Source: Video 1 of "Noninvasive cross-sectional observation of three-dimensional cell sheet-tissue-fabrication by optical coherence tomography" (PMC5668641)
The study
The authors grow cells on temperature-responsive dishes, release them by cooling as intact sheets, and use optical coherence tomography (OCT), a label-free optical method, to view living sheets from above and in cross-section.

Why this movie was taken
It follows one sheet of NIH3T3 mouse fibroblasts after transfer with medium onto a polystyrene culture dish, at 37 °C. Medium is removed after transfer so the sheet can spread, and new medium is added later to prevent drying. Upper panel ("Gap image"): grey top view merged with red, which marks spaces between sheet and dish, identified from OCT signal intensity. Lower panel ("OCT image"): cross-section. The green line in the upper panel marks where the cross-section is taken. The number on the right is minutes after transfer (0 to 24); playback is 60 times real time. Resolution is about 9 µm vertically and 20 µm horizontally; no scale bar.

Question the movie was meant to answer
How does the contact between the cell sheet and the dish surface behave over time after transfer, and where?

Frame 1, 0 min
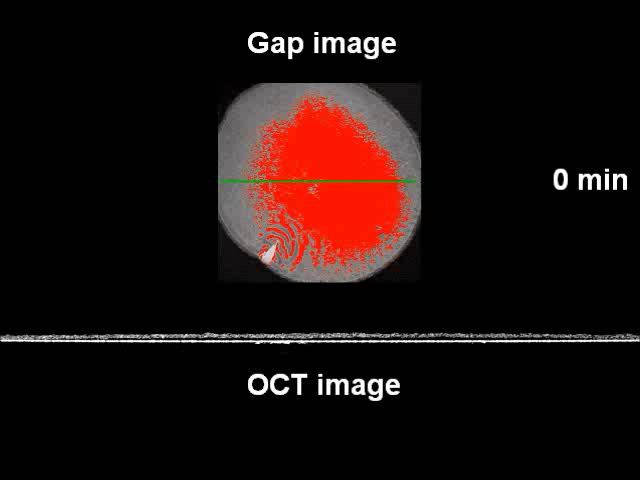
The system is a living sheet of NIH3T3 fibroblasts, held together by cell-cell contacts and the matrix the cells have deposited. Cooling makes the culture polymer hydrate and let go without enzymes, so in sheets harvested this way the junctions, integrins and basal matrix, including fibronectin, generally survive. That underside can act as a ready-made glue, but only where it touches the new dish. Medium carried beneath the sheet must first leave; integrin-matrix bonds can then form and, at 37 °C, the actin cytoskeleton can reinforce them. The experiment asks where and how fast this gap closes.

At transfer, the sheet mostly rests on trapped fluid. The gap signal fills its centre, while a rim of uneven width already lies against the dish, or closer than OCT can separate. The speckled border suggests a gap tapering toward the detection limit, perhaps with patchy contact. In cross-section, the thin cell layer runs nearly flat above the dish, so the fluid is a shallow film rather than a tall blister. At one edge, arcs surround a bright wedge, probably a local fold or trapped bubble; their banding may be optical interference, so contact there is uncertain. Proximity alone does not yet show adhesion.

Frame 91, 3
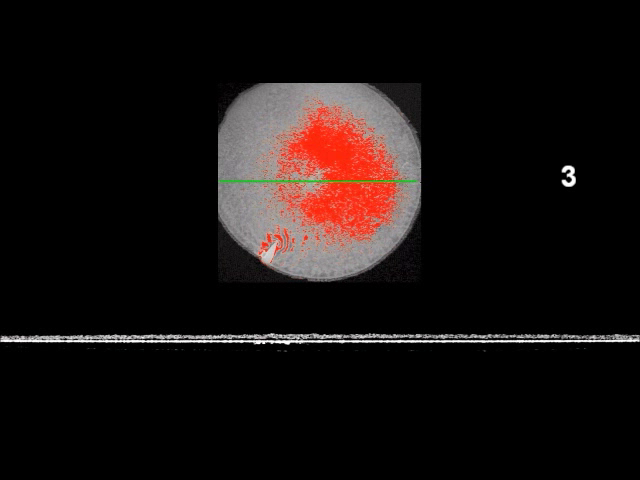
The sheet is settling onto the dish as the medium beneath it drains or is squeezed out, and contact advances inward from the existing rim. The gap area falls by about a third in these three minutes, but unevenly: it retreats most on the side with the broad rim and toward the fold, and least on the opposite side. A small patch near the centre, already close to the dish at transfer, widens and begins to join the advancing contact, so closure also spreads from an interior foothold.

Speckle now invades formerly solid gap, supporting a film thinning toward the detection limit. The bands around the wedge contract toward it, as expected if the sheet is flattening there.

In the first minute one stretch of margin, between the fold and the slow side, draws in by about 5% of the sheet's radius, partly a small shift of the whole sheet and perhaps slight contraction or a retreating medium edge. The outline then holds, so outward crawling or spreading cannot explain the closure. Capillary suction after medium removal and the sheet's weight probably drive drainage; matrix and integrins may then hold each newly touching area, though binding itself is not visible.

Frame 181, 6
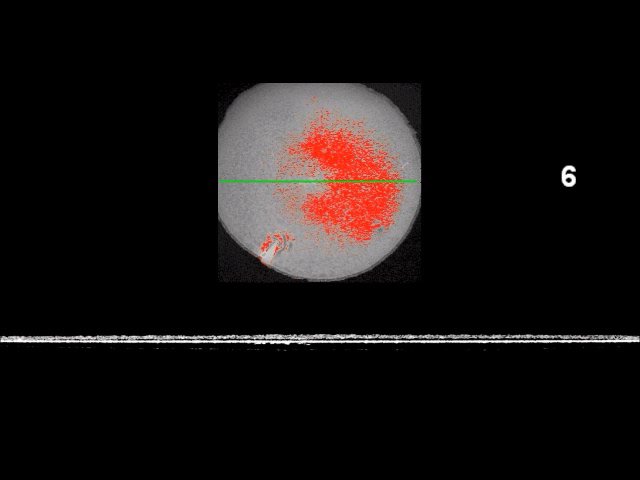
The sheet continues to settle, and its interior foothold has now largely merged with the advancing contact. The remaining gap is a crescent that opens toward the broad-rim side. Contact also advances from the end of the gap farthest from the fold, while the opposite margin hardly moves. Fine speckle spreads through the body of the gap as well as its edges, so the fluid film is probably thinning across much of its area, not only being rolled up from one side. The cross-section still shows a thin separation on the slow side.

A ring of contact, or near contact, already surrounds this fluid, so it must seep through that thin seal or up through the sheet. Fibroblasts generally lack epithelial tight junctions, so leakage between cells is plausible, though not visible here. Viscous resistance rises steeply as a film thins, which could make the last fluid slow to leave. Bands at the fold shrink further, while the sheet's outline holds, still favouring drainage over crawling.

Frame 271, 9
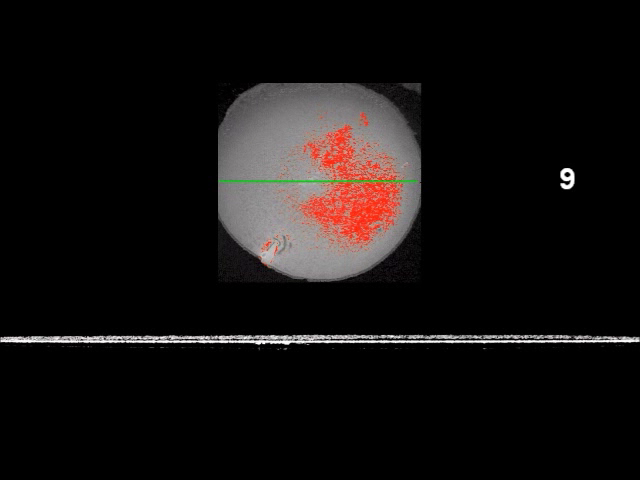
The sheet is still settling, but contact now gains ground mainly at the end of the gap farthest from the fold. There the remaining gap breaks up and narrows into an angular lobe, while the slow-side margin and the lobe nearer the fold barely move. The interior foothold hardly advances either, so the easily drained areas have probably closed, leaving a thin film that escapes slowly, as viscous resistance would predict.

One spot runs against the trend: beyond the shrinking lobe, a small isolated gap patch emerges around 7 min, then grows denser and persists. Contact is therefore not strictly one-way. Fluid displaced from the closing lobe may have pooled there, or the sheet may have lifted locally through a wrinkle or cell-generated tension. The top view also darkens nearby, so a shift in OCT intensity could contribute. Touching regions may not yet be firmly bonded. The sheet's outline shows no clear expansion.

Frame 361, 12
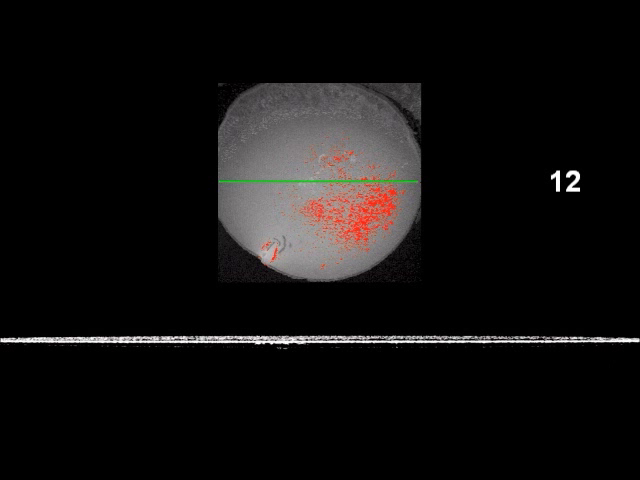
The sheet is closing onto the dish faster than in the previous interval, chiefly at the end farthest from the fold. There the gap lobe thins from within and is only scattered speckle by 12 min. The main pocket on the slow side also becomes sparse throughout, yet its outer margin holds, which supports a thinning film more than a contact front sweeping across it. As fluid leaves, more matrix on the underside can meet the dish, though bonding remains unseen.

The isolated patch from the last note is nearly gone by 10 min, so that separation was temporary; briefly pooled fluid or an intensity change now seems likelier than lasting detachment.

The sheet's far rim darkens and turns grainy, probably because the medium film above it is thinning or draining and exposing surface relief. Because gaps are identified by intensity, this dimming may exaggerate the closure, especially near 12 min. The outline still shows no clear spreading.

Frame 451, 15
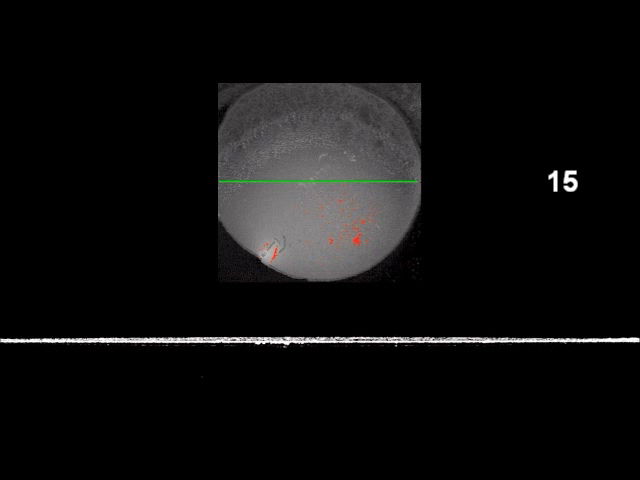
The sheet is now closing its last broad pocket, and most of its underside lies against the dish or closer than OCT can separate. The remaining gap area falls by more than nine-tenths in these three minutes. The scattered remnant of the far lobe is essentially gone by 14 min; the slow-side pocket thins at every step from 12 min, and its long-stable outer margin gives way after 13. In the cross-section, the dark separation between the foothold and the slow side, still resolved along more than half of that stretch at 12 min, is nearly absent by 15, supporting real settling. The image also dims overall, so some faint gap signal may simply have been lost.

Two gaps remain at 15 min. A compact one stands out in the speckle by 13 min, probably fluid gathered as its surroundings closed, or a small wrinkle holding the sheet up. The slit at the fold changes little, suggesting a geometric obstacle that drainage alone cannot quickly remove.

The grainy zone advances inward from the far rim, consistent with continued thinning of the overlying medium. It uncovers a dark spot just where the isolated gap patch appeared earlier, so that patch may have marked weakly scattering tissue rather than a true lift. Integrin bonding may be starting beneath the settled areas, but the outline still shows no clear spreading.

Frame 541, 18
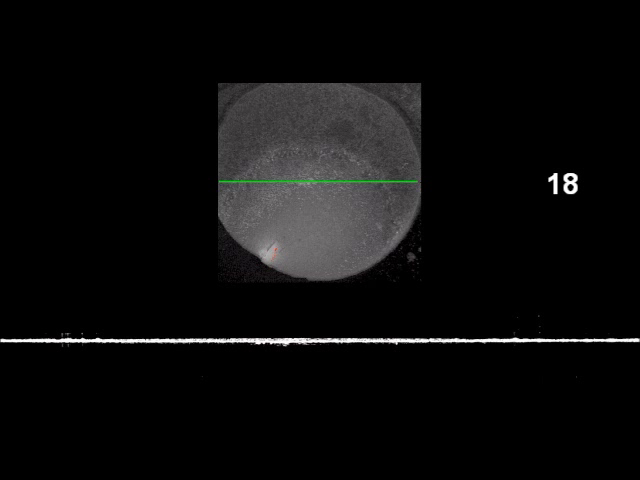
The sheet has now closed almost all of its resolvable gap. The scattered pocket and its compact core are nearly gone by 16 min and absent by 17; the core was simply the last of the broad pocket to fade. Only the fold still holds a gap, and its slit shrinks clearly by 18 min. Bent tissue there probably props the sheet up, although dimming may hide some residual signal.

The medium above the sheet seems to be vanishing too. The graininess moves inward from the far rim as a band, leaving dimmer, uniform tissue behind it, and then appears along both sides around a smooth area near the fold, as expected if the edge of a receding film passes over the tissue. In cross-section no dark separation remains to close, yet the bright layer above the dish keeps getting thinner along its whole length, including flanks that settled much earlier. That thinning is therefore not simply gap closure: loss of overlying medium, flattening of the sheet and loss of water from its cells could each contribute.

Thinning liquid could press the sheet down by capillarity, bringing its matrix within integrin reach. The steady outline still shows no spreading, and drying is becoming a risk.

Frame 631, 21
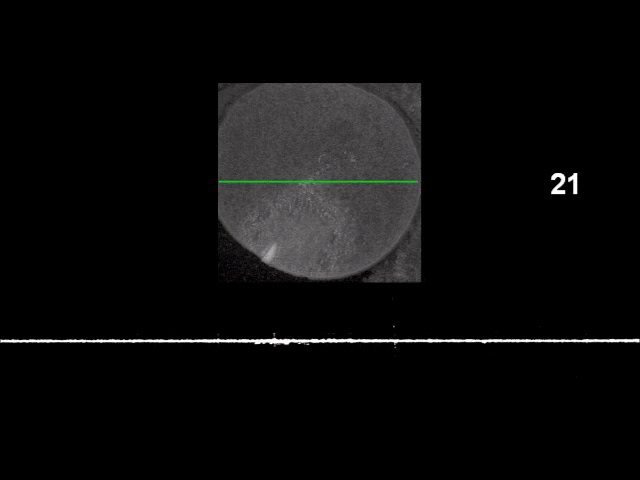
The sheet has now closed its last resolvable gap: the slit at the fold fades through 19 min and is absent by 20. The bright wedge there also narrows, so the fold has probably flattened enough for the bent tissue to meet the dish, though it still stands out and dimming could hide a small void.

The sheet is also losing the liquid above it. The smooth area by the fold shrinks and turns grainy by 20 min, while tissue farther away passes from grainy to dim and uniform, so the grain again behaves as a passing stage at the receding film's edge. The cross-section thins to one fine line along its whole length, probably because the tissue itself now lies flat and is losing water as well as its covering film. The bare dish beside the sheet changes on the fold's side too, consistent with liquid retreating there.

Full apposition gives integrins their chance to bind matrix to plastic, but continued evaporation would concentrate salts around the cells. The outline still shows no spreading.

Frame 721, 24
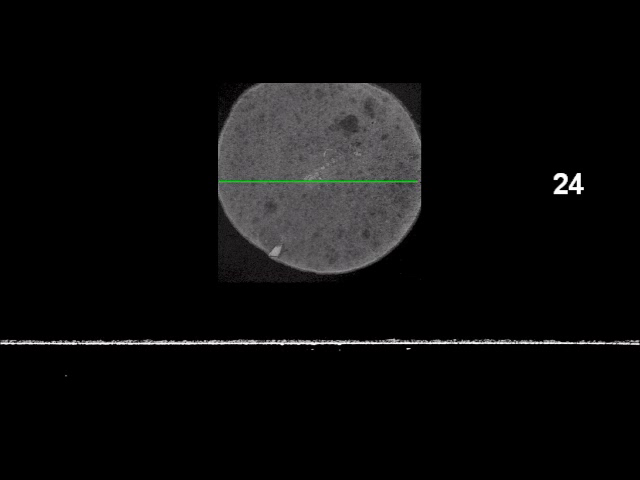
The sheet passes a first, gentle test: fresh medium covers it by 23 min, yet it neither floats off nor regains any gap signal through 24 min. Until about 22 min the surface film kept retreating, leaving only a small grainy patch by the fold. Rewetting then restores contrast, and the cross-section shows a thin speckled cell layer directly on the bright dish line, with no resolvable dark space. Its height is well under half that at transfer. Dimming therefore probably did not account for most of the earlier closure; in the companion movie of stacked C2C12 sheets, rewetting does bring back a trace of gap signal, so the readout can reveal hidden gaps.

Capillary suction no longer holds the sheet down once it is submerged, so matrix on its underside, perhaps with early integrin bonds, now probably does. As medium arrives, however, the sheet and its landmarks shift together by about 4% of its width. Movement of the dish or view is the simpler reading, but a slide across the dish cannot be excluded.

Dark patches stand out, some already faint before flooding, so they are probably thinner or less scattering tissue. One lies where the isolated gap patch appeared at 7 to 9 min, another where the last compact gap sat. The fold persists as a compact wedge. Allowing for the shift, the outline is unchanged, so spreading is still not evident.

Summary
A fibroblast sheet released by cooling should keep its cell junctions and the matrix on its underside, but that matrix can grip a new dish only once trapped medium leaves. At 0 min the sheet rested on a shallow central film inside a rim already against the dish. By 6 min contact, or near contact, had advanced unevenly and merged with an interior foothold, leaving a crescent-shaped gap. Closure came in two phases: it slowed from about 15% of the starting gap area in the first minute to about 3% per minute at 7 to 8 min, then sped up to about 9% per minute by 12 as the surface film thinned. The far lobe was scattered speckle by 12 min and gone by 14; the slow-side pocket collapsed from 12 to 17 min, and the fold's slit closed by 20. Drainage under capillary suction and weight probably drove this, since the outline showed no spreading. The liquid above appeared to recede from about 9 to 22 min, dimming the image. After medium was added by 23 min, the sheet regained no gap signal, consistent with early matrix-based attachment, although it shifted as a unit by about 4% of its width. Integrin binding was never visible.

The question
The movie answers this partly: clearly for where and when the resolvable gap closes, but not for adhesion itself. Contact starts around the rim and at one interior foothold (0 and 6 min), expands from the broad-rim side and the end farthest from the fold (6 and 12 min), and reaches the slow-side pocket, then the fold, last (18 min shows only the fold's slit; none remains by 20). Closure is patchy. One spot seems to reopen at 7 to 9 min, but it overlies a dark patch in the tissue, so it may be an intensity effect. Dimming weakens exact timing after 12 min, but the cross-section loses its dark separation over the same minutes and the rewetted 24 min frame supports lasting apposition. Gaps below about 9 µm, and bond strength, remain unknown.

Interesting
1. The sheet settles early at its interior foothold, near a granular bright streak still visible at 24 min. The cross-section there shows extra signal beneath the dish line from the start, so a strong scatterer is likely. Denser cells or matrix might sag or stick first, or debris or a mark on the dish might bridge the gap. Confidence is low; staining for nuclei and fibronectin after OCT, across several sheets, would test it.

2. The sheet contains dark patches at 24 min, some visible from 13. Two overlie unusual gap spots: the isolated patch of 7 to 9 min and the compact gap of 13 to 16. They may be thin, cell-poor regions that scatter weakly and mimic a gap, places where fluid lingered, or areas altered by drying. I am fairly sure they belong to the sheet, but unsure of the cause. Confocal thickness maps with live/dead staining, with and without the medium-free period, would separate these.

3. The sheet does not visibly spread, even once apposed: after a slight inward draw of one margin in the first minute, the outline stays within about 1 to 2% of its radius. Its cells may need longer to build adhesions, or drying may slow them. For comparison, stacked stem-cell sheets on pig heart adhered significantly by their basal side at 30 min (PMC4596823). Confidence is moderate over 24 min, though part of the edge is cropped. Hours-long imaging of the whole edge with paxillin and actin reporters, under controlled humidity, would test it; blocking integrins before reflooding would test what holds the sheet.

